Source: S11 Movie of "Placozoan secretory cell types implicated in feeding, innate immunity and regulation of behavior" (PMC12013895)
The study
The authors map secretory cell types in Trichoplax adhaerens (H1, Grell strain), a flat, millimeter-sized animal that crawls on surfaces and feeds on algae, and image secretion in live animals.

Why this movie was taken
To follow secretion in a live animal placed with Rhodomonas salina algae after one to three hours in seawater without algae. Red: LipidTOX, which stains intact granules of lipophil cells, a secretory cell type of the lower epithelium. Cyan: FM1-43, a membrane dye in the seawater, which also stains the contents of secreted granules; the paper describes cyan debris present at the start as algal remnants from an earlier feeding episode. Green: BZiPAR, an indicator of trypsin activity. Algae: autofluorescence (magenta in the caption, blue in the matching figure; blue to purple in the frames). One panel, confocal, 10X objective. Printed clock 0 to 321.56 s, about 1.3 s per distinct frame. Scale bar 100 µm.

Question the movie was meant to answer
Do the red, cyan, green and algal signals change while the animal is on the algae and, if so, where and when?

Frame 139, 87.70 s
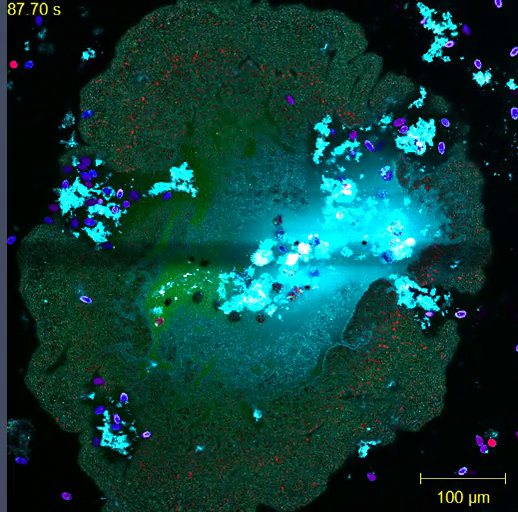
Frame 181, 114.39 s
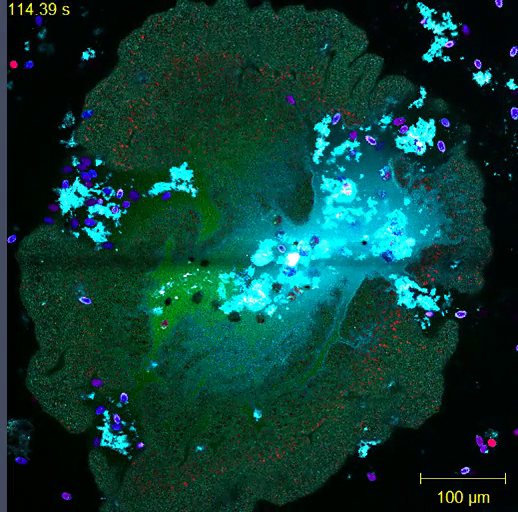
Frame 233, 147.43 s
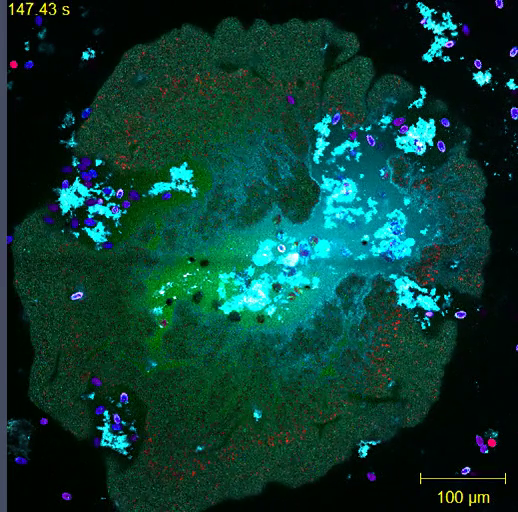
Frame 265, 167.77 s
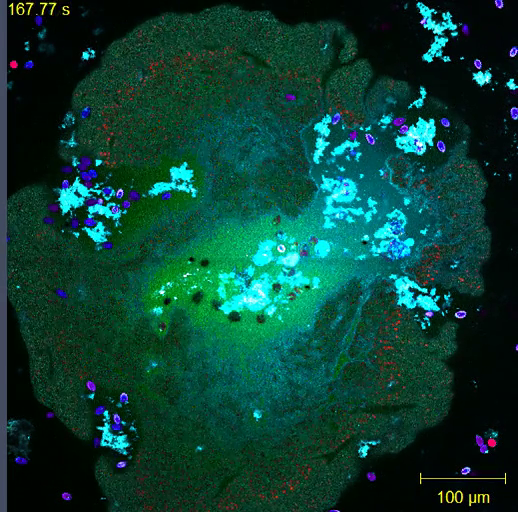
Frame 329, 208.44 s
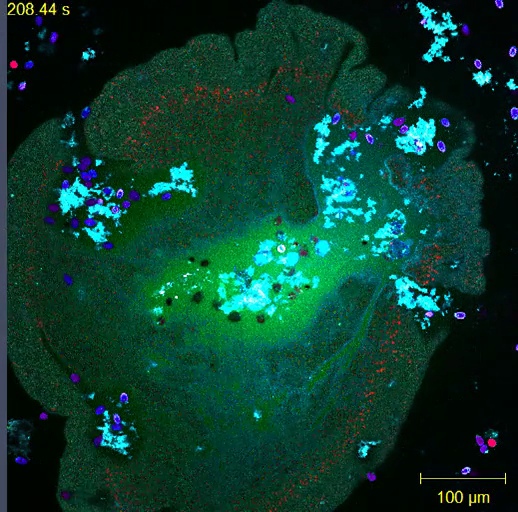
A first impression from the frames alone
Two lobes touching the same digest differ in LipidTOX-stained granules, possibly a discharged and an undischarged territory. Seen: once both lobes show sharp FM1-43-lined edges, the right tongue carries dense LipidTOX granules beside dead algae, while the upper-flank lobe shows only sparse specks. The early FM1-43 secretion clouds lay along the pocket's upper and lower borders. Inference: the sparse lobe may contain lipophil cells that were emptied at 7-10 s or during the earlier meal, and the tongue may contain cells that were not triggered. Sharp edges in both lobes make defocus a weaker explanation, although a curled tongue could turn its granule layer into the focal plane. This could help resolve the LipidTOX question left open in the summary.

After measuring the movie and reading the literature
Granule-rich and granule-poor folds differed before secretion
Two folds touching the same digestion pocket differ in stained secretory granules, but that difference was there before any secretion was seen, probably because one fold belongs to a bright granule ring near the animal's margin and the other lies deep in the interior.

Two tests needed to settle this could not be completed: there is no z-stack, and the upper lobe's tissue could not be tracked back to frame 1 (minimum correlation 0.12, closure error 7 and 15 px). What follows concerns one animal and two lobes.

The difference the first reader saw is real. Between frames 131 and 393 the right tongue holds 46-75 bright red spots per 10,000 µm² and the upper-flank lobe 3-32, against 0-3 in empty background. Whole granules pasted into the lobe were recovered 18-20 times of 20 at the lower threshold.

The discharge reading fails mainly on timing. In frames 1-13, before or just as the first clouds form, the tongue already has 48 and the lobe 5; just afterwards the lobe has 8 and 9. It dips to 0-3 only at frames 61-160, with the algal plume over it, then rises to 32.

Position fits better. Granules concentrate in a ring about 45-105 µm from the margin. In the tongue 107 of 109 detections, repeats of about 5-12 granules, lie in that range, partly because of where the box sits; the lobe is about 200 µm in. At frames 405-447 a red row assembles along the right margin beside the tongue. A second right-hand lobe on the same pocket is rich (58-90 from frame 61), so touching the pocket does not predict poverty. I infer that the tongue is folded ring tissue.

Why the lobe looks poor is untested. Five interior boxes range from 0 to 22.6 at the start, with the lobe at 4.9, so it is ordinary but the interior is not uniform. The later rise is local: the lobe ends above 6 of 6 boxes, so an animal-wide focus shift is excluded as its cause. Green texture in the lobe is similar when red spots are absent and when they are many, so simple blur is not shown. Local lifting, tissue sliding in, or a true radial difference remain. Emptying at the earlier meal cannot be excluded; I give it about 10%, because replacement of a secreted large granule was never seen within several minutes. In S12 in-focus granules are nearly uniform, a weak control.

Fig 8A shows the ring and the red at the tongue at -1.9 s, uncommented. Targeted, partial discharge, folding and a radial lipophil zone are published. Whether the tongue's cells were untriggered cannot be tested at this scan speed. Observation confirmed; discharged-versus-undischarged reading not supported.

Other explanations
1. Lobe emptied at 7-10 s in this movie (4%). For: it borders the pocket; some lipophil cells near algae discharge. Against: 5 before, 8 and 9 just after, in frames 15-49. The dip to 0-3 at frames 61-160 fits late loss, but it follows by tens of seconds, coincides with the cyan plume (lobe green and blue means about double) and reverses.
2. Lobe emptied in the earlier meal (10%). For: old debris in the pocket; interior boxes vary, which patchy earlier discharge could produce; green texture does not show blur. Against: granules appear in the lobe within minutes, while replacement of a secreted large granule was not seen within several minutes in 2015, and smaller deep granules should remain. Not excluded, because the movie starts too late.
3. Genuine radial difference in granule size or brightness (part of the 80%). Not separable from focus here.
4. Tongue untriggered: possible, untested at single-cell level. Counts do not fall to frame 393 (36-75), but 5-11 spots at about 1.3 s per frame cannot show that none discharged. It would not explain the contrast at frames 1-13.
5. Glare hiding red: unlikely for whole granules (18-20 of 20 recovered), but unmixing losses under the plume are untested and could cause the dip.
6. Noise: rejected (background 0-3).

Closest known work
PMC4558020 (opened), the nearest: LipidTOX or Lysotracker granules are secreted only near algae, typically within 15 µm; the overlying surface moves from the glass; the ventral surface folds deeply; large granules were not replaced within several minutes. Differs: fast 40X imaging of single granules; no comparison of two folds.
PMC6737977 (opened): a lipophil zone inside a marginal zone about 100 µm wide, cells uniform within it. Differs: here brightness peaks in a ring at 45-105 µm and most of the interior looks poor.
PMC12013895 (source, opened): as above.
PMC11452194 (preprint of the source): seen in search, not opened.
What is left as new: only the unreported detail that the bright ring is folded in beside the pocket in one animal.

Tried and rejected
A red-minus-max(green, blue) detector gave zero in the lobe at nearly all times but found only 0-5 of 20 pasted granules there; not used for the lobe comparison. First depth profile had a wrong scale and overgrown mask; replaced. Red-only threshold 10 separates tissue poorly from background. My earlier wording that the interior is uniformly as poor as the lobe rested on one region (lower interior, 0-3); five boxes range 0-22.6, so it is withdrawn. Back-tracking, the first reader's own proposed test, failed for the lobe and is only suggestive for the tongue. A first attempt at these checks returned no output. A z-stack cannot be run from this file.

